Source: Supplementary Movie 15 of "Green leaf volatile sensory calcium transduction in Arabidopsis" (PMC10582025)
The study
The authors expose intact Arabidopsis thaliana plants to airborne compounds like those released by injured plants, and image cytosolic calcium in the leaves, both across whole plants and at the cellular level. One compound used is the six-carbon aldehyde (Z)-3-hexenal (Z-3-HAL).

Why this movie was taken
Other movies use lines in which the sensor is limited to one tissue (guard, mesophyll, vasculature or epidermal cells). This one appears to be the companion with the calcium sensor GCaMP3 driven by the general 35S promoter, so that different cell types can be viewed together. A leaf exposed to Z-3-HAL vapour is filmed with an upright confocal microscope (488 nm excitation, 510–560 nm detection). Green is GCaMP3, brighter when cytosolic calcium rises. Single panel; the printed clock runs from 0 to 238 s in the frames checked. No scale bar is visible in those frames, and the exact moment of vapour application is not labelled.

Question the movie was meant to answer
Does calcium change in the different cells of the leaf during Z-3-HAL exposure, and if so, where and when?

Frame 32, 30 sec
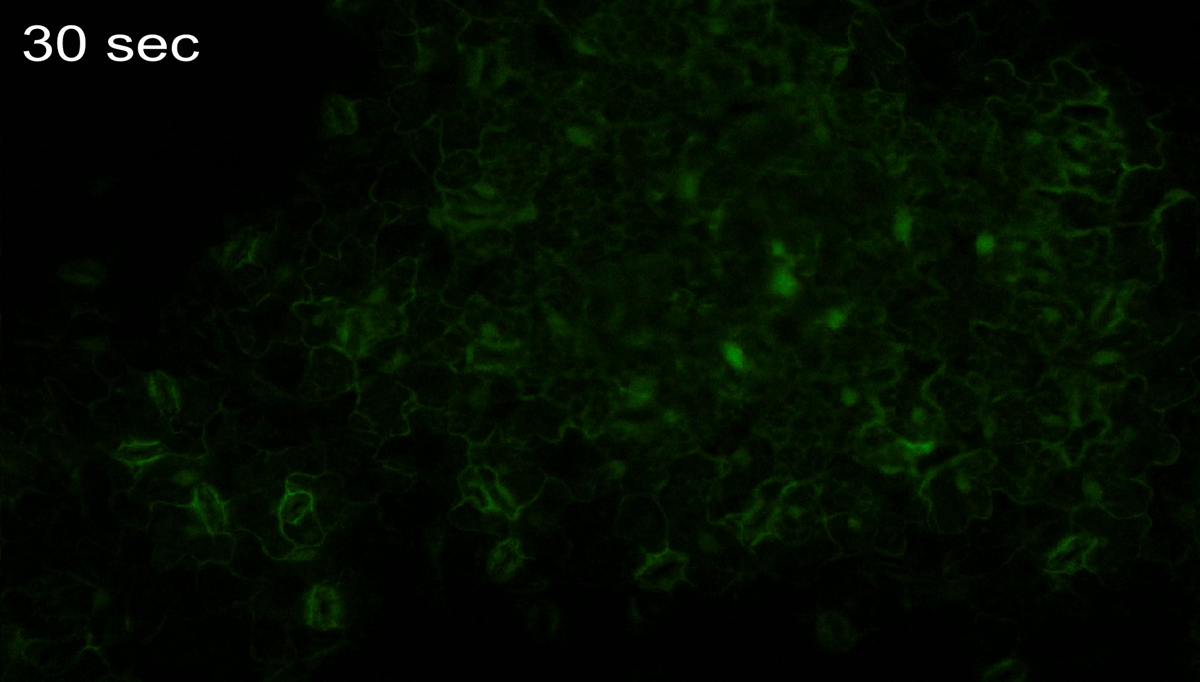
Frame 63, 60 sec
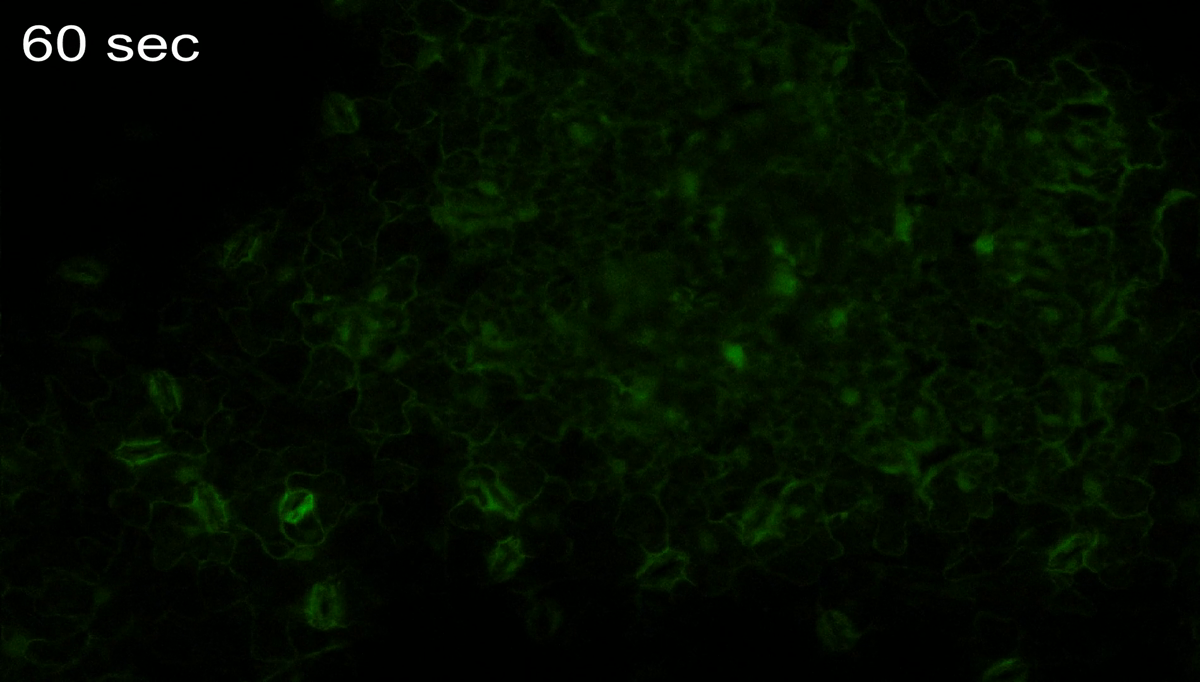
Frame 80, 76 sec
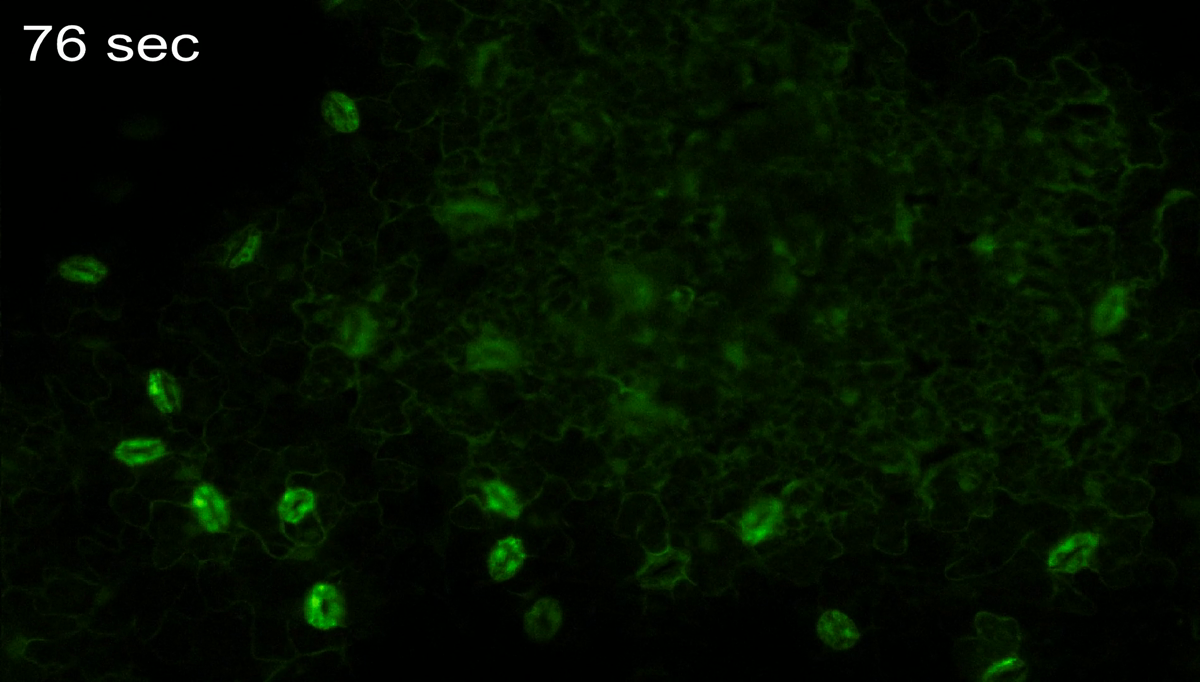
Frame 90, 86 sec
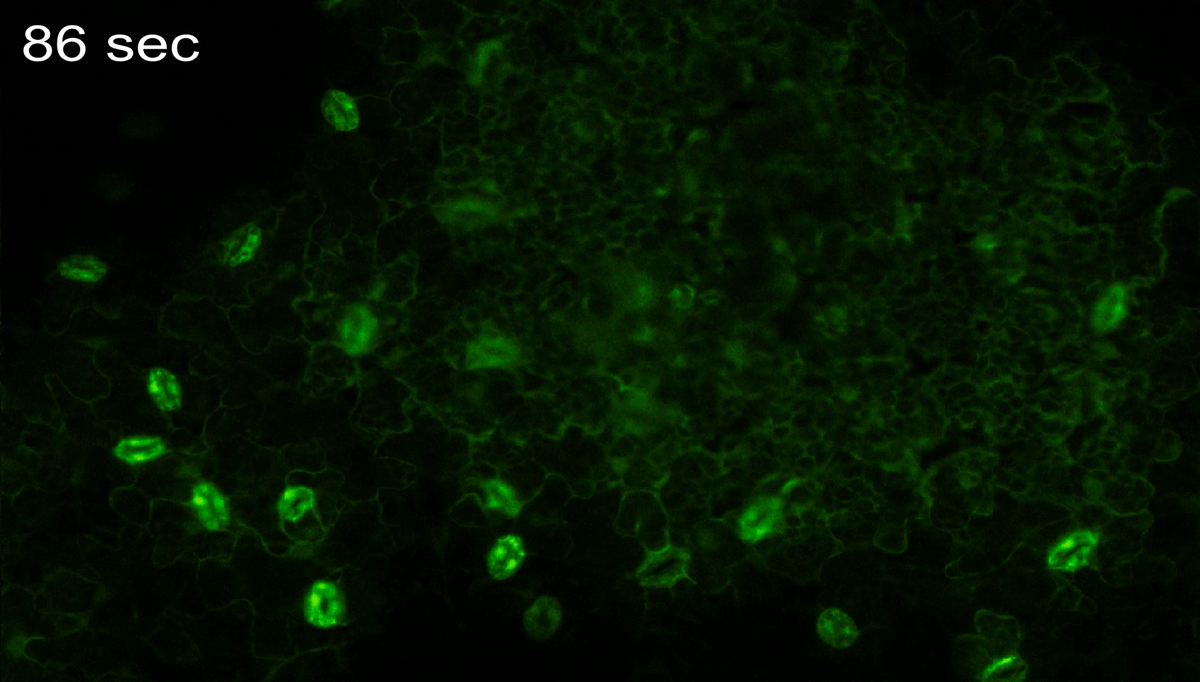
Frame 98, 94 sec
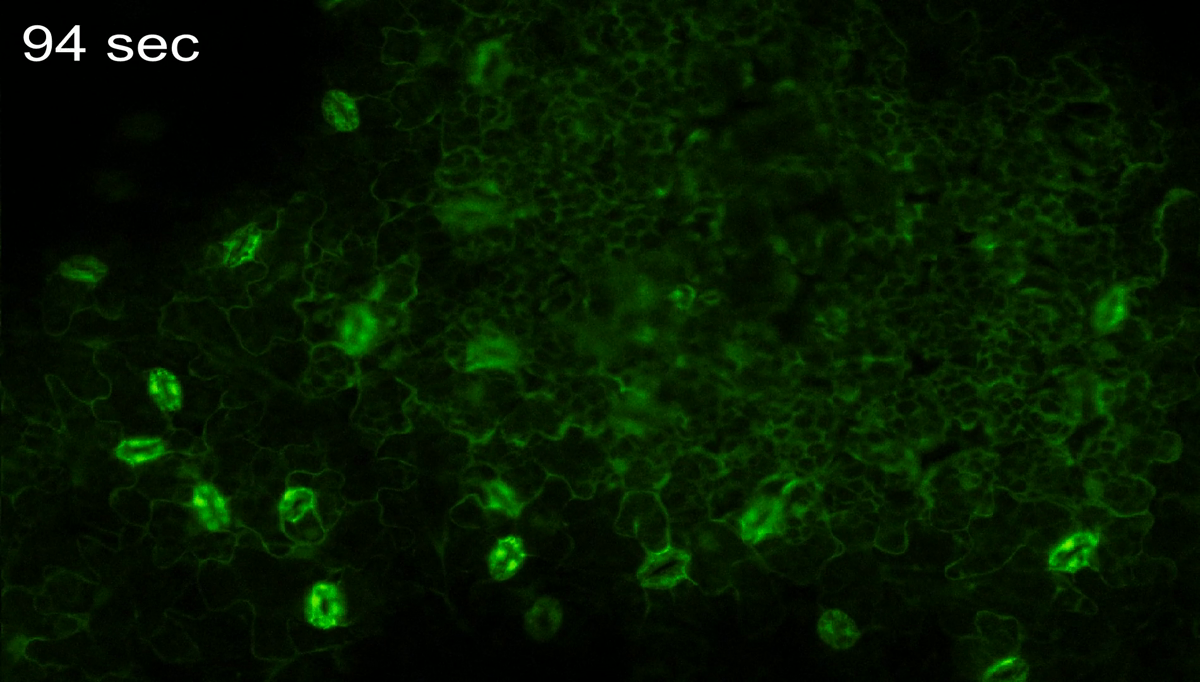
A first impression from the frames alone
One guard cell raises calcium alone, well before its sister and before nearly all other stomata. The frames show one half of this pair brightening by 54-60 s while its sister is still at rest; the sister joins at about 67-76 s, whereas most other pairs rise nearly together. Both cells share a pore and should meet almost the same vapour, so dose alone explains the gap poorly. Inference: sister cells can differ in sensitivity or channel state, or this was a spontaneous transient that happened to precede the common response. The pair also looks smaller than its neighbours and sits inside small nested cells, so it may be a young stoma whose threshold differs.

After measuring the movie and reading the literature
One guard cell fires before its sister
As a leaf met an airborne wound signal, one cell of one breathing pore raised its calcium about 17 seconds before its partner and about 8 seconds before any other guard cell measured, although partner cells elsewhere usually started within a few seconds of each other.

First, what is missing and what went against the claim. There is no vapour-free cellular movie, so the rate of spontaneous single-cell transients, the decisive test, cannot be measured. And sister guard cells do not fire independently as a rule: their onsets are closer than those of shuffled partners in this movie (4.4 versus 6.0 s, p=0.023, 16 pairs) and more so in Movie 12 (2.1 versus 5.0 s, p=0.0008, 11 pairs).

The sighting itself is real. In one stoma at the lower left, one guard cell brightens from about 52 s while its sister stays dark until about 70 s. The onset map steps sharply along the pore. A split along the pair's long axis gives 54.9 and 71.6 s, a lag of 16.7 s; a control split across the same pair gives 2.2 s. The cell leads every other guard cell measured by about 8 s. Drift was sub-pixel, the signal unsaturated, and the surrounding walls steady.

It is rare. Only this pair and one other (11.8 s) of 16 lag by 10 s or more, and 5 of 16 by 5 s or more; the median is 3.8 s, against 1.5 s for the control split. In Movie 12, 0 of 11 reach 5 s.

My best reading, about even odds, is that a factor shared by the pore mostly sets the time, while each cell adds its own threshold, extreme in this one. Supporting this, the early cell stays raised into the common response rather than returning to rest. The sister fired at the ordinary time, so no recruitment is visible, in one pair. The main rival is a spontaneous transient, well known in guard cells. None appeared in 32 guard-cell halves before 45 s; in Movie 12 one dim half of 22 just passed the 0.2 limit. That baseline is too short to exclude a rare event. Mechanism, stomatal age and vapour arrival are untested.

The paper reports that guard cells respond first, as averages. Supplementary Fig. 6 shows this field at 0, 70 and 140 s; Figs 6 and 8 are whole-leaf. I found no sister timing there or in the review file. The nearest paper opened, PMC1762337, cites injection of one guard cell that left its partner unchanged. What remains new is one early sister in a volatile response: a small addition to a known kind of behaviour, from one leaf.

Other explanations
1. Spontaneous single-cell transient shortly before the common response (about 35%). For: such transients are known, the cell is an outlier and sisters are otherwise correlated. Against: 0 of 32 guard-cell halves here exceeded dF/F 0.2 during about 10-45 s (maximum 0.07); in Movie 12, 1 of 22 reached 0.21, in one of the dimmest stomata (F0 4.9), probably noise but not excluded. The early cell did not return to rest. The baseline is about 36-48 s, vapour arrival is unmarked, and the decisive vapour-free test cannot be run.
2. Local exposure, touch or damage affecting one cell (about 8%). Nearby stomata start at 66-73 s and the small enclosing cell sampled was flat until after 70 s; damage untested.
3. Young or small stoma (about 5% as sole cause). Responding area 1048 px is close to B, E, F (1007-1034), and F lags only 0.8 s; but it is in the lower part of the range (median about 1270), and age was not measured.
4. Focus or drift artefact (about 2%). Both cells are outlined from frame 1, walls steady, drift sub-pixel, across-split control 2.2 s.

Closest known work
PMC1762337 (opened, passages): nearest. Stomata act autonomously in blue light; it cites earlier work in which cyclic ADP-ribose injected into one guard cell lowered its turgor while the partner was unchanged. Same: one sister can respond alone. Differs: turgor after injection, not calcium onset to a volatile; originals not read. Left as new: the timing of one early sister in a volatile response, n=1.
PMC10582025 (opened, passages): source movie; guard cells first, no sister timing.
PMC13150291 (opened, passages): commentary on spontaneous guard-cell calcium oscillations; no sister timing in passages read.
PMC9313475 (opened, passages): spontaneous transients common in fresh epidermal strips, absent in guard cells of open stomata.
PMC6771588 (opened, passages): ABA calcium signals in intact leaves, with timing differing between stomata relative to closure.
PMC4507714, PMC9120628, PMC12241493 (opened, passages): guard-cell calcium; no sister timing found.

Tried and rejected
General independence of sister cells: rejected by the shuffled-partner test in both movies. Focus/drift, saturation and repeated frames: no support. Small or young stoma as cause: weak, age unmeasured. Lag-maximising split: replaced as headline by the long-axis split. First Movie 12 onset maps had mis-set centres and were discarded. Movie 14 uninformative for guard cells. Not runnable: vapour-free single-cell transient rate.

